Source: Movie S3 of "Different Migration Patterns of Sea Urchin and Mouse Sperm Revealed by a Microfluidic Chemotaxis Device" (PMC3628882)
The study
The authues load sperm into the centre channel of a three-channel agarose device, run a test chemical and plain medium through the two side channels so that a gradient forms by diffusion, and film and track the swimming sperm. Sea urchin sperm are tested with resact, a peptide from the egg jelly coat; mouse sperm with progesterone.

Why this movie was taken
It is a resact-treated sample at low cell density (8×10^6 sperm/ml), so that single cells can be followed; other movies show sperm without resact. Arbacia punctulata sperm are in artificial sea water at room temperature. From t = 0, 10 nM resact is pumped through the source channel and medium through the sink; resact diffuses from left to right. Single-panel brightfield, no fluorescent marker. Field 400 × 200 µm; played in real time at 25 fps, about 19 s. No clock is printed, and the exact time of the first frame relative to t = 0 is not stated.

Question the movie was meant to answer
How do individual sea urchin sperm swim while resact diffuses in from one side, and does their movement have any directional bias along the channel's width?

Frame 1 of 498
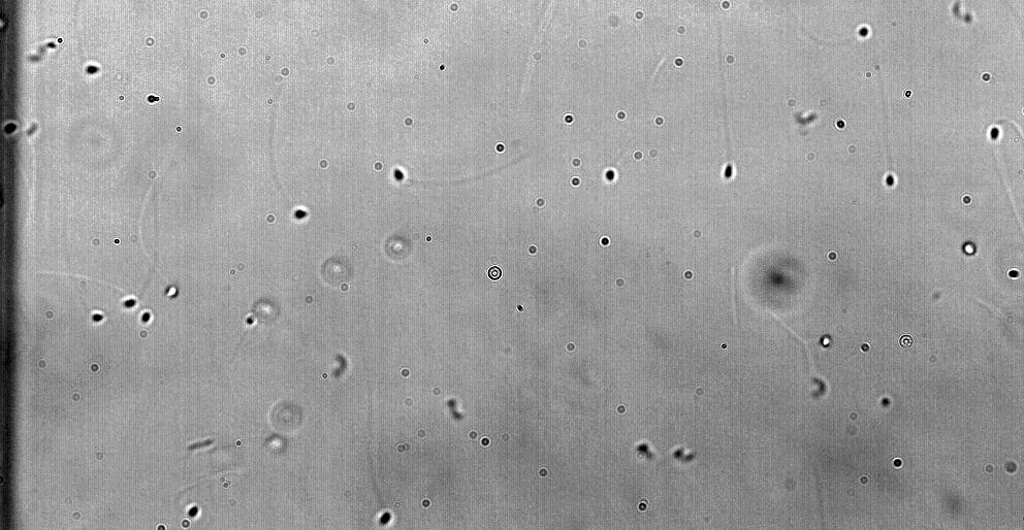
Each *Arbacia* sperm is a small, dense head driven by one long flagellum, whose dynein motors slide microtubules to make bending waves. Near a surface, sea urchin sperm typically swim in circles because their beat is asymmetric. In other work, resact binds a receptor guanylyl cyclase on the flagellum; cGMP then opens potassium channels, the membrane hyperpolarizes, and later calcium entry through CatSper makes the beat more asymmetric. A circling cell thus samples the gradient, and timed turns alternating with straighter runs shift its path toward the egg. Here 10 nM resact diffusing from the source side replaces the egg, testing whether paths gain a bias across the channel.

At this moment the sperm are sparse and scattered across the channel, including a few close to the source-side wall, with no obvious crowding there. Compact heads mark cells near the focal plane, several trailing a faint flagellum roughly 50 µm long, some gently curved and others nearly straight; blurred forms are probably cells at other depths. Heads point in varied directions. A still frame cannot separate swimming from stuck or immotile sperm, and neither resact nor calcium is visible, so whether the cells have begun responding is unknown.

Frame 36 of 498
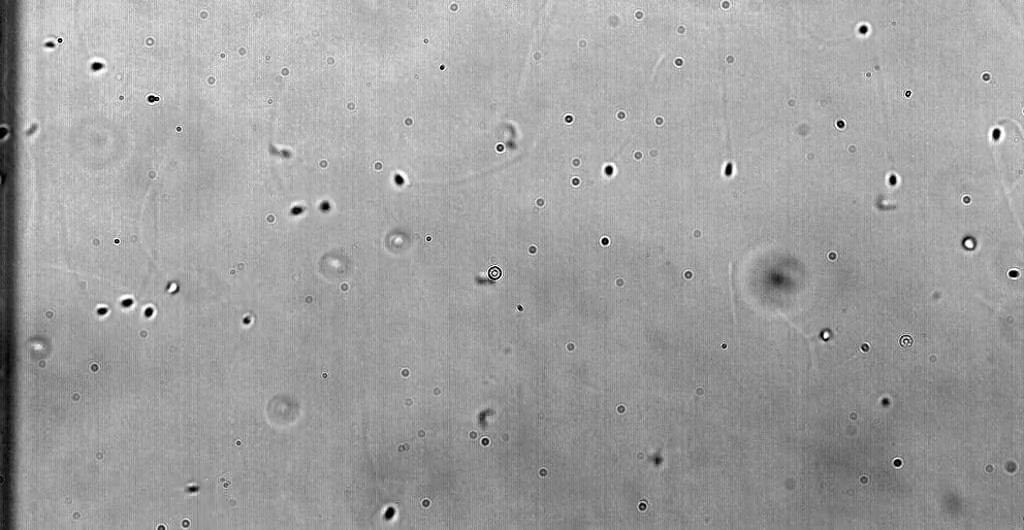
The sperm fall into two groups: swimmers that circle on broad arcs because their flagella beat asymmetrically, and cells that barely move. Over these 1.4 s one swimmer far from the source turns counterclockwise through about 300° on a loop some 130 µm across, while another near the source wall turns clockwise through more than half a circle on a loop only about 60 µm across. Handedness and curvature therefore already differ between cells. Speeds are about 220–290 µm/s, so the short, comma-shaped smears, each about 10 µm long, fit a head travelling near 250 µm/s during one frame; their curve probably reflects head yaw as the flagellum beats. Many of the blurred forms in the first frame were thus swimmers rather than cells at other depths.

Most compact heads shift only 1–3 µm, and several keep a visible, nearly unchanged flagellum, so these cells are probably stuck or quiescent. One near the source side shifts roughly 9 µm, so weak or tethered beating is possible.

The swimmers remain scattered, with no visible enrichment toward the source. That does not rule out a resact response: about one circle per cell is too little to judge drift of the circling path, and a peptide gradient changes little so quickly.

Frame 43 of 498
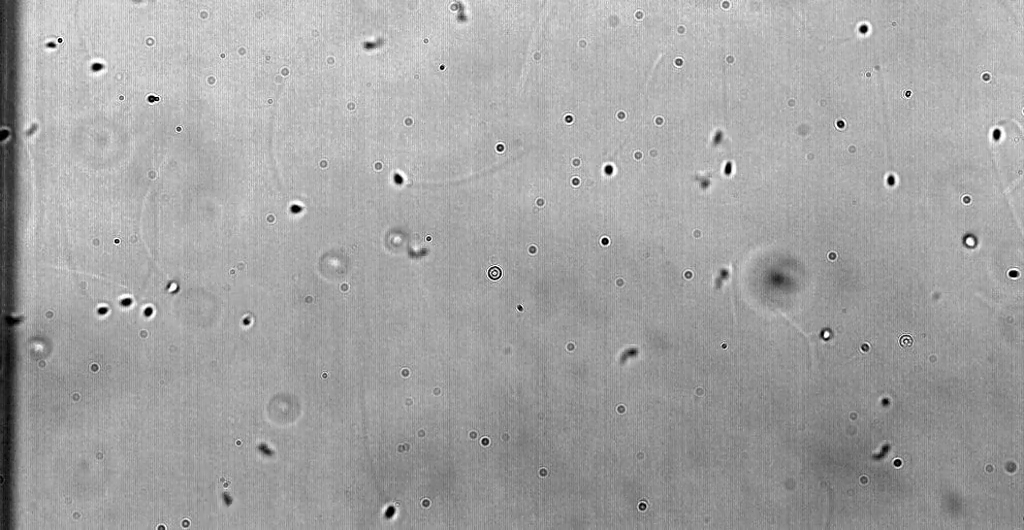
The swimming sperm are tracing broad arcs because each flagellum beats asymmetrically, so the propulsion that carries a cell forward also rotates it. Over 0.28 s, trackable cells cover about 50–80 µm, or 200–290 µm/s. The counterclockwise swimmer far from the source closes its first full circle here, about 1.6 s after the movie began, within about 15 µm of its starting point, so one lap brought it almost no net progress across the gradient. Most others also bend counterclockwise in this view, as expected if they share one beat asymmetry and swim along the same surface. Two break the pattern. A compact-headed cell leaves its resting neighbour along a clockwise path, so a compact head does not prove immobility. Another, mid-channel, turns abruptly the opposite way from its earlier curve. A resact-evoked calcium turn is possible, but that usually tightens the existing curve, so a wall encounter or three-dimensional swimming may explain it better.

Swimmers head both toward and away from the source. Most turn only about 30–70° in this interval, so their headings cannot yet reveal drift up the gradient.

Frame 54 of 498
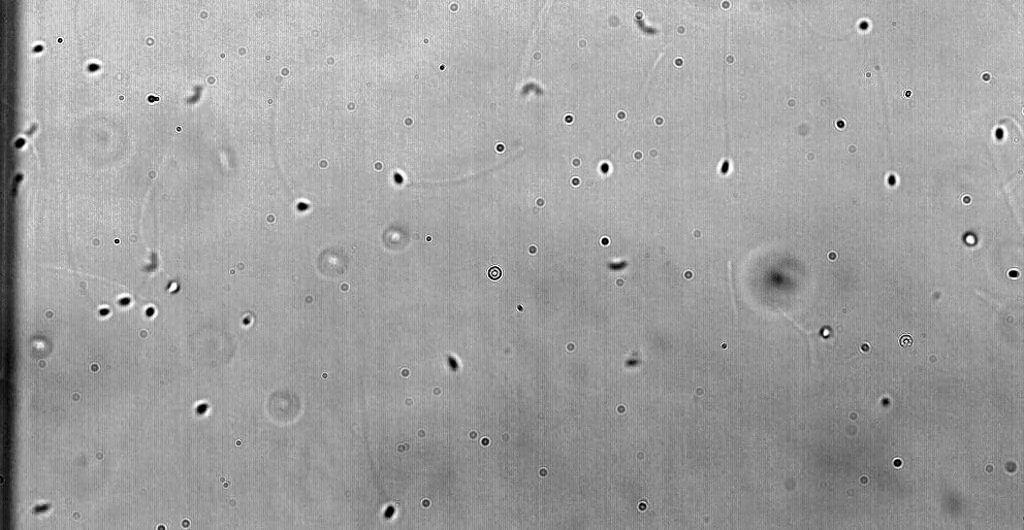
Steady, asymmetric beating carries most swimmers along broad arcs at about 250 µm/s, and the arc itself keeps changing whether a cell faces the source. Over 0.44 s, one mid-channel sperm heads sourceward, then bends counterclockwise by about 80° to run nearly along the channel. Another passes a resting cell on a gentler counterclockwise arc toward the source. A third bends clockwise by more than 110° and ends heading along the channel, so handedness is still mixed. One swimmer leaves the source wall almost straight for roughly 110 µm, down the expected gradient, probably steered by the wall.

Two cells break their pace. One nearly stops mid-channel for about 0.2 s, then restarts within a frame or two at roughly 200 µm/s. Another slows and veers clockwise just as it crosses behind a passing sperm, where that cell's flagellum should be beating, so contact is a likely cause. Brief surface adhesion or a calcium-driven change in beat could also explain the stall. Headings show no common bias yet.

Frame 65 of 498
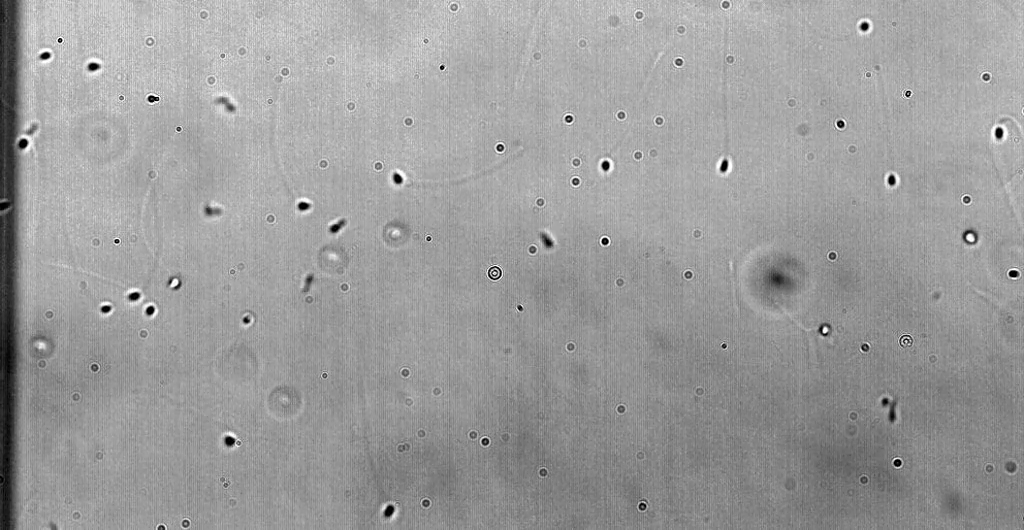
Several swimmers now run toward the source, two almost straight. One covers about 120 µm in 0.44 s with little turning. The other is the cell that stalled mid-channel a moment ago: it restarts straight into a 120 µm sourceward run at about 280 µm/s, so its pause was reversible. Work on sea urchin chemotaxis links straighter runs up the gradient to falling calcium and a more symmetric beat, so these paths fit a resact response, but cells moving away from any surface could also straighten. The sperm that bent clockwise earlier also continues sourceward, gaining some 95 µm at 260 µm/s. A fourth turns clockwise by over 100° from heading slightly down-gradient to sourceward, while one deeper in the channel arcs counterclockwise away from the source. That is too few cells to establish bias.

Another sperm passes a resting cell while its contrast flips from bright to dark, so it is crossing the focal plane, then nearly stops sideways. This supports three-dimensional swimming as one source of mixed handedness; surface contact may explain the slowing. Near the source, another compact cell moves about 17 µm, then halts.

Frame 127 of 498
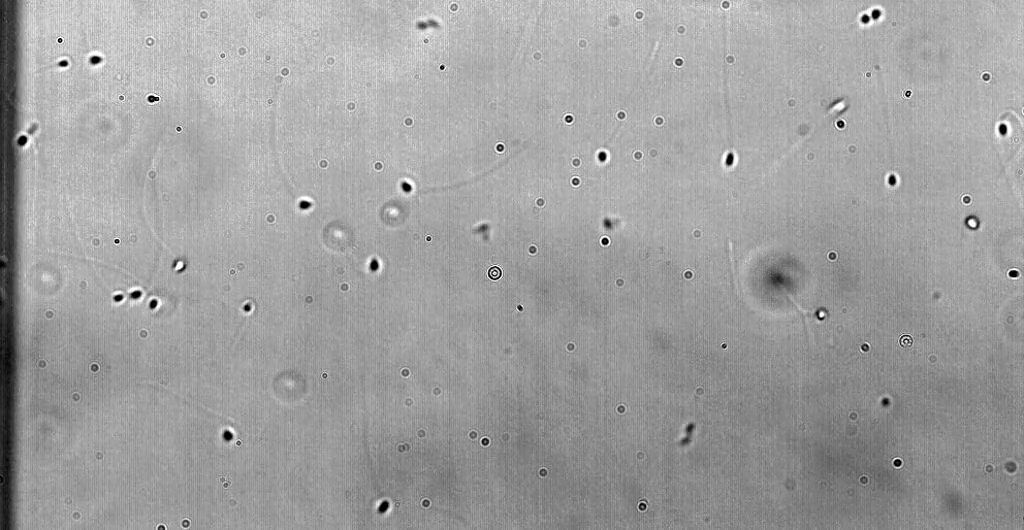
A sperm with a persistently asymmetric beat closes a full circle. Mid-channel and beyond, it turns counterclockwise through about 350° in 1.6 s at roughly 255 µm/s, on a loop some 120 µm across, and returns to within about 15 µm of where it began, so its exposure to the gradient cycled with almost no net gain. Similar counterclockwise arcs recur about once a second at one edge of the field, probably from another circler mostly out of view. Work near a glass surface reports tighter circles in this species, about 24 µm in radius (PMC4557273).

Sperm also switch between free swimming and near rest, so these are not two fixed populations. Mid-channel, one swimmer stops early in this 2.5 s interval and stays put for at least 2 s. Another parks beside a resting cell on the sink side and remains. A third, nearer the source, holds still for roughly 0.4 s, then moves off. Head adhesion to the chamber surface is the likeliest cause, because the stops occur at different positions across the gradient; a calcium-induced arrest cannot be excluded.

Several resting cells creep up to 5–7 µm, mostly the same way along the channel while surface debris stays fixed, so slow flow is likelier than beating; one out-of-focus cell follows a slow counterclockwise arc at about 20 µm/s.

Swimmers reach the source wall, yet do not accumulate: by the end, the clear fast swimmers are all mid-channel or farther.

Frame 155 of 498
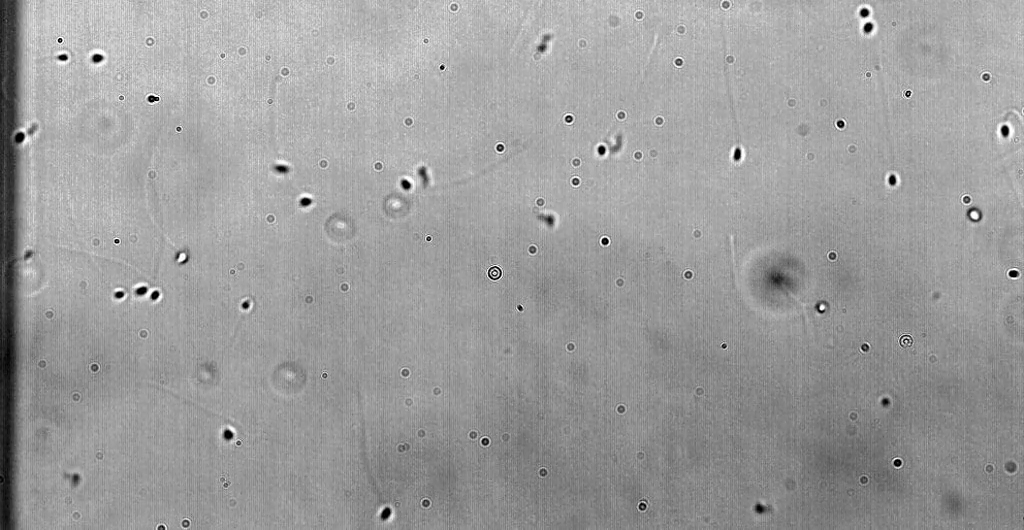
The circling sperm goes round again. In 1.1 s it turns counterclockwise through about another 270° at roughly 255 µm/s, on a loop some 80 µm across the channel and 120 µm along it. It ends only about 30 µm from where it began, nearly all of that along the channel, so its exposure to the gradient changed cyclically with almost no net gain toward the source. As it passes a resting sperm, that cell shifts about 4 µm, probably by contact or flow.

A compact-headed resting cell, probably the one that parked earlier, restarts and reaches about 200 µm/s, carrying it some 150 µm away from the source on a gentle clockwise arc. Its arrest was therefore reversible. Another sperm leaves the source side clockwise, turning by about 170° and ending some 200 µm farther out. Two nearby sperm run along the channel with opposite curvature, so handedness remains mixed. One position snapshot cannot establish attraction.

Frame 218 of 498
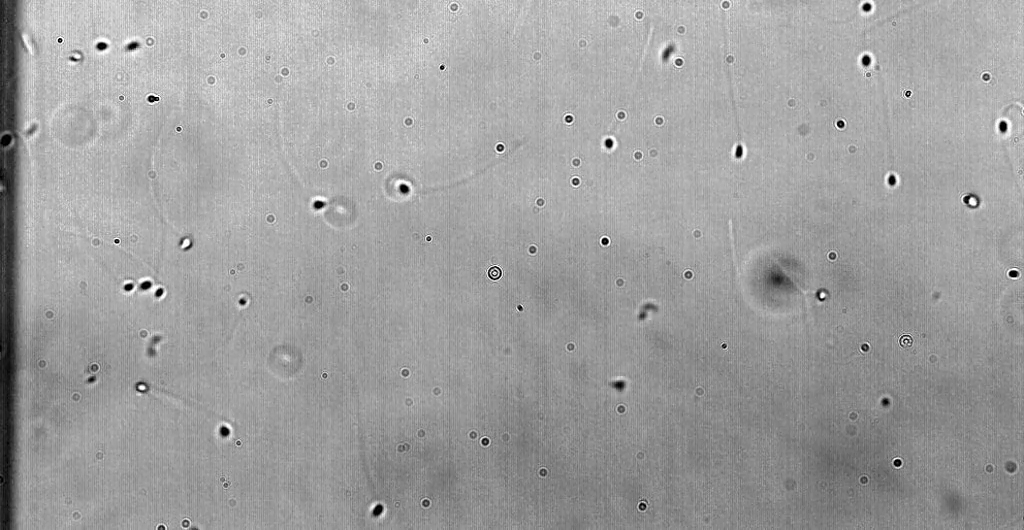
Fast swimmers now take paths ranging from closed loops to straight runs. The circling sperm completes about 400° more in 1.7 s, and its loop has shifted roughly 50 µm toward the source since the last lap. That is how a drifting circle up a resact gradient should look, but one cell cannot separate it from chance. Another runs almost straight for about 220 µm at 290 µm/s and reaches the source wall. Against these, a third runs straight for about 230 µm, mostly along the channel, and ends some 100 µm down-gradient, while a fourth leaves the source wall on a wide counterclockwise arc and curves back toward it.

A defocused cell beside the source wall barely moves for about 1.6 s, then is gone from that spot. Another near the source probably comes up toward focus at only 30–60 µm/s while moving sourceward. Some arrests may therefore be on the opposite chamber surface, with slow restarts.

At the sink-side end of a resting pair, one cell creeps steadily along the channel, about 13 µm in 2.5 s, too slowly and evenly for a calcium-evoked turn. Several resting cells shift 3–6 µm, most but not all the same way along the channel, while debris stays put, so slow flow with some contact or beating is likelier than drift of the field. The clear swimmers end split between mid-channel and the source side.

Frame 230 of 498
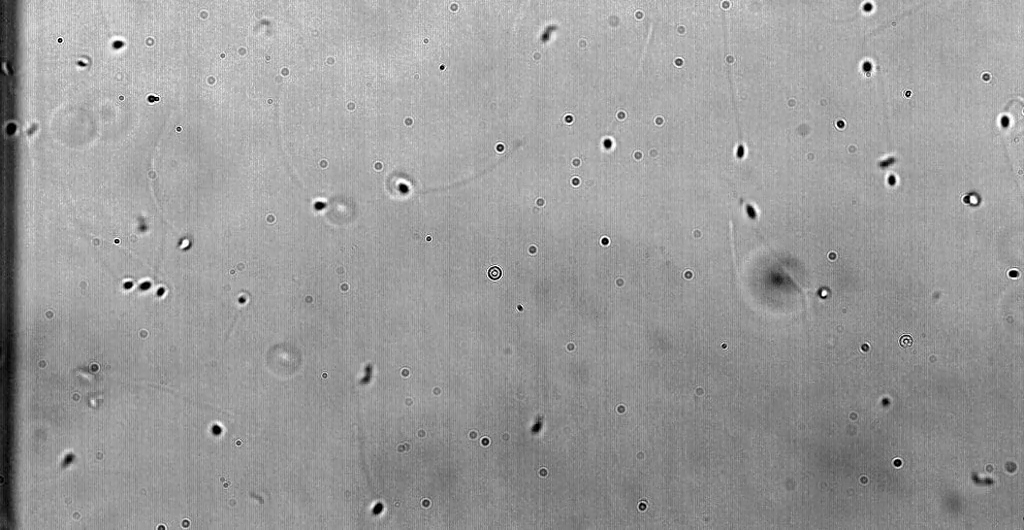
The swimmers differ widely in curvature, probably reflecting different beat asymmetries or depths. Near the source, a slightly defocused sperm probably completes almost a full clockwise loop, only 25–30 µm across, in 0.48 s. This is much tighter than the earlier 75–100 µm loop, as calcium-enhanced asymmetry could produce, but tilted swimming, cell-to-cell variation or crossing tracks could also explain it. Mid-channel, another swimmer bends counterclockwise, then runs nearly straight sourceward, gaining about 100 µm at roughly 230 µm/s.

A third sperm swims down-gradient, curls back sharply counterclockwise and almost stops near a resting cell's flagellum, so contact or adhesion is as plausible as a resact-evoked turn. Near the source, a compact cell advances about 20 µm sourceward at 50–80 µm/s before blurring, suggesting that slow motion can carry it out of the focal plane.

One swimmer probably reaches the source wall while another leaves it, and headings remain mixed, so there is still no clear bias.

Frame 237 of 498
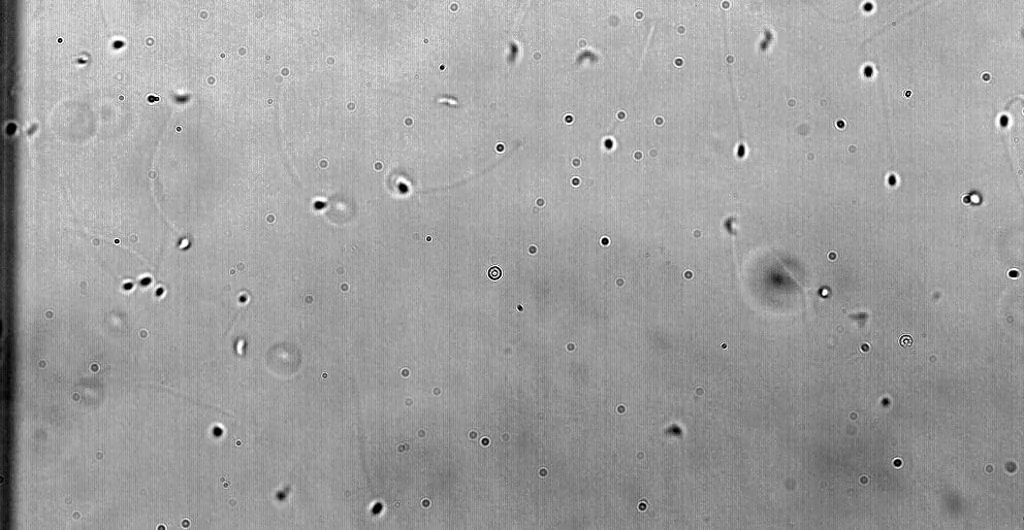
Some swimmers hold a tight circle while others run nearly straight, so beat asymmetry, and probably orientation in depth, still differs between cells. Near the source, a slightly defocused sperm turns clockwise through at least half a circle in 0.28 s, on a loop about 35 µm across. This is probably the tight looper noted before; repetition would argue against crossing tracks and favour sustained asymmetry or tilted helical swimming over one brief calcium turn. Nearby, another curls counterclockwise by about 130°, reversing a down-gradient heading to sourceward at roughly 250 µm/s.

Two straight runs oppose each other: one sperm gains about 50 µm sourceward from the sink side, while another probably covers some 75 µm away from the source. A symmetric beat is therefore not confined to up-gradient travel here.

The sperm that slowed beside a resting flagellum stays there, its head swinging in place, which suggests adhesion or entanglement. One swimmer reaches the source wall, but headings still show no shared bias.

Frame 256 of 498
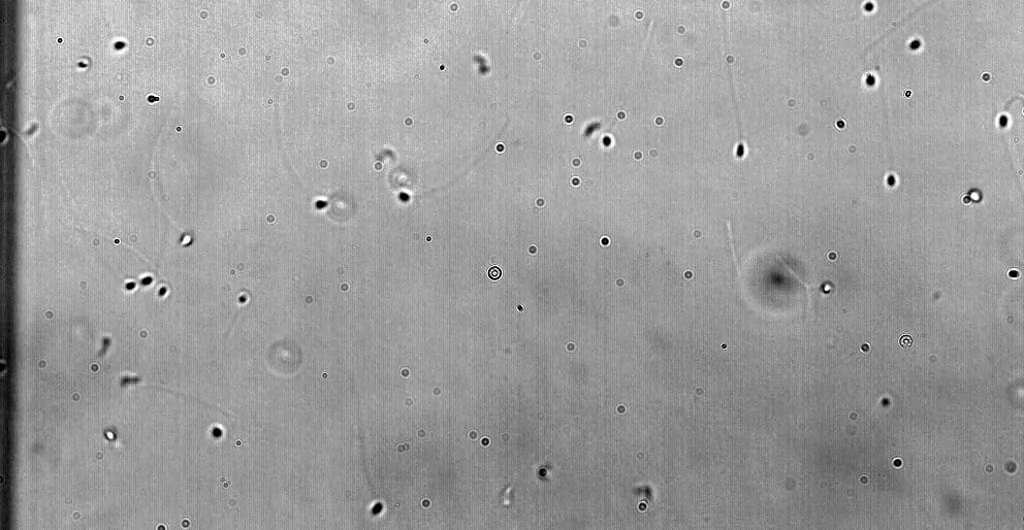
Straight swimming now occurs in several directions relative to the gradient. The longest run is sourceward: a sperm entering from the sink side crosses mid-channel almost straight, gaining about 185 µm toward the source in 0.8 s at 265 µm/s. Near the source, a defocused sperm runs almost straight along the channel for about 130 µm at 200 µm/s, probably gaining little resact. A third covers about 170 µm at 285 µm/s, mostly along the channel but ending some 75 µm down-gradient, and two swimmers leave the source wall down-gradient at 260–290 µm/s. A symmetric beat, possibly aided by walls, explains these paths without requiring attraction.

Near the source, another cell moves only about 45 µm/s in projection as its head sharpens from a diffuse ring, then doubles back. It is probably swimming steeply between depths, so some of the slow motion I attributed to weak beating or sluggish restarts may be vertical travel.

The sperm held beside a resting flagellum leaves within 0.3 s, just as the long sourceward runner passes within about 10 µm of it, and swims off sourceward at about 270 µm/s. Its arrest was therefore reversible, with contact or flow possibly helping release it; lasting entanglement is less likely.

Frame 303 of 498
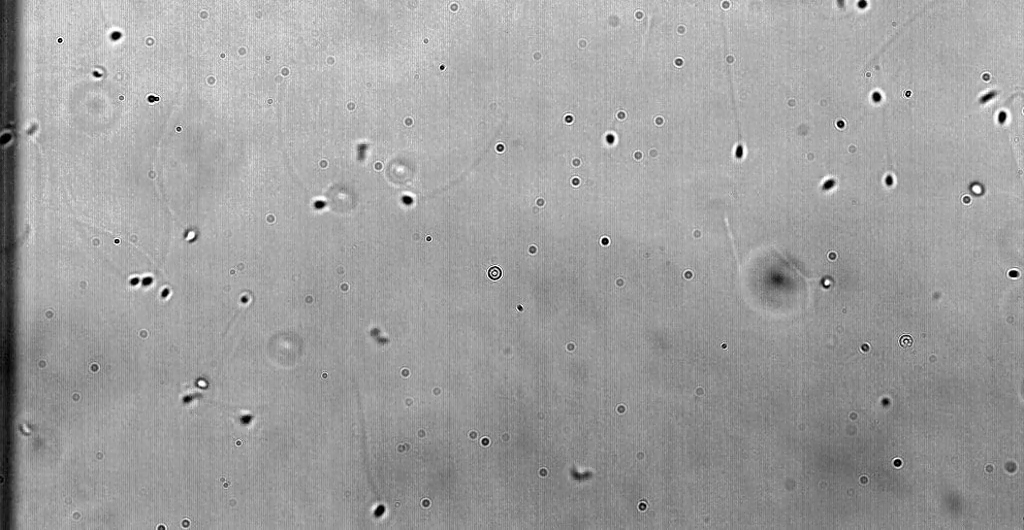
Flagellar motility here is graded rather than simply on or off: two sperm move at only a fraction of the free-swimming speed. On the sink side, a compact-headed cell that entered from the sink edge slows from about 65 µm/s, meets a resting neighbour early in this 1.9 s interval and slips past it. It travels about 65 µm in all, averaging 30–40 µm/s, of which roughly 35 µm is sourceward. Its head stays fairly sharp throughout, so this slowness is hard to explain as vertical travel; surface drag, partial adhesion or a weak beat fits better. The neighbour is displaced about 7 µm, which suggests contact or flow.

Nearer the source, another cell holds still for over 0.6 s, then leaves at about 40 µm/s. Its head turns from dark to bright and its flagellum becomes a visible arc, so it has probably changed depth or tilt before nearly settling again about 20 µm away.

Fast swimmers reach the source side repeatedly, three of them on fairly straight runs that gain 125–150 µm, while another travels some 170 µm down-gradient on a more curved path. Straighter sourceward travel fits resact steering, but the cells do not accumulate at the wall and remain spread across the channel.

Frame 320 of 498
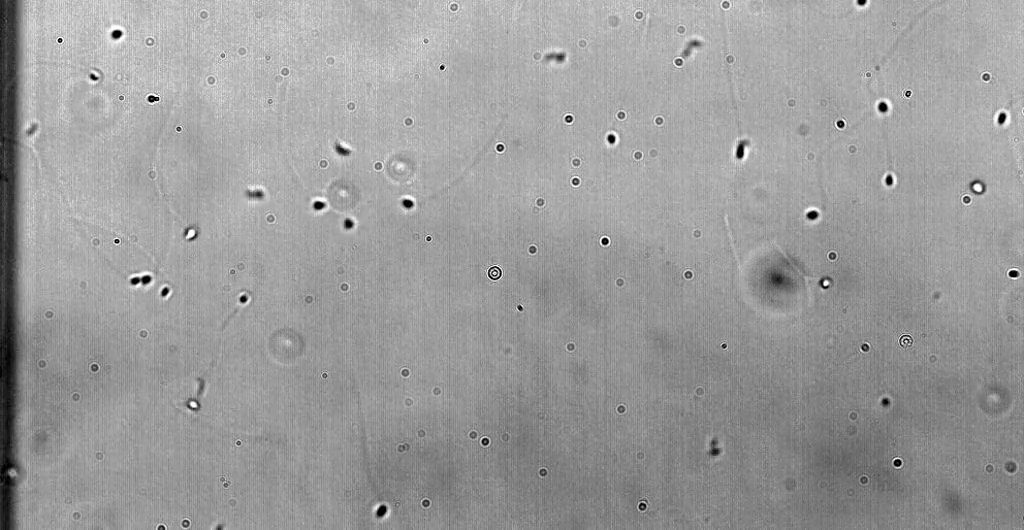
Several sperm swim at similar speeds on differently shaped paths, so beat asymmetry can vary without much change in propulsion. In 0.68 s, one swimmer runs almost straight and obliquely toward the source for about 170 µm at 250 µm/s, gaining roughly 125 µm up the expected gradient. Another, at about 260 µm/s, turns clockwise by some 90° while moving nearly 150 µm down-gradient. Straighter up-gradient and more curved down-gradient travel is what calcium-controlled steering predicts, but the earlier straight down-gradient runs weaken that reading.

Nearer the source, a third sperm curves counterclockwise by about 100° at 200 µm/s, ending sourceward after first heading away. A fourth runs mainly along the channel on the sink side, bending gently sourceward.

In the close pair near the source, the heads shift 5–9 µm and change places around each other as another sperm passes, probably through contact or tethered beating. The slow sink-side cell still creeps at about 20 µm/s. No collective bias is evident.

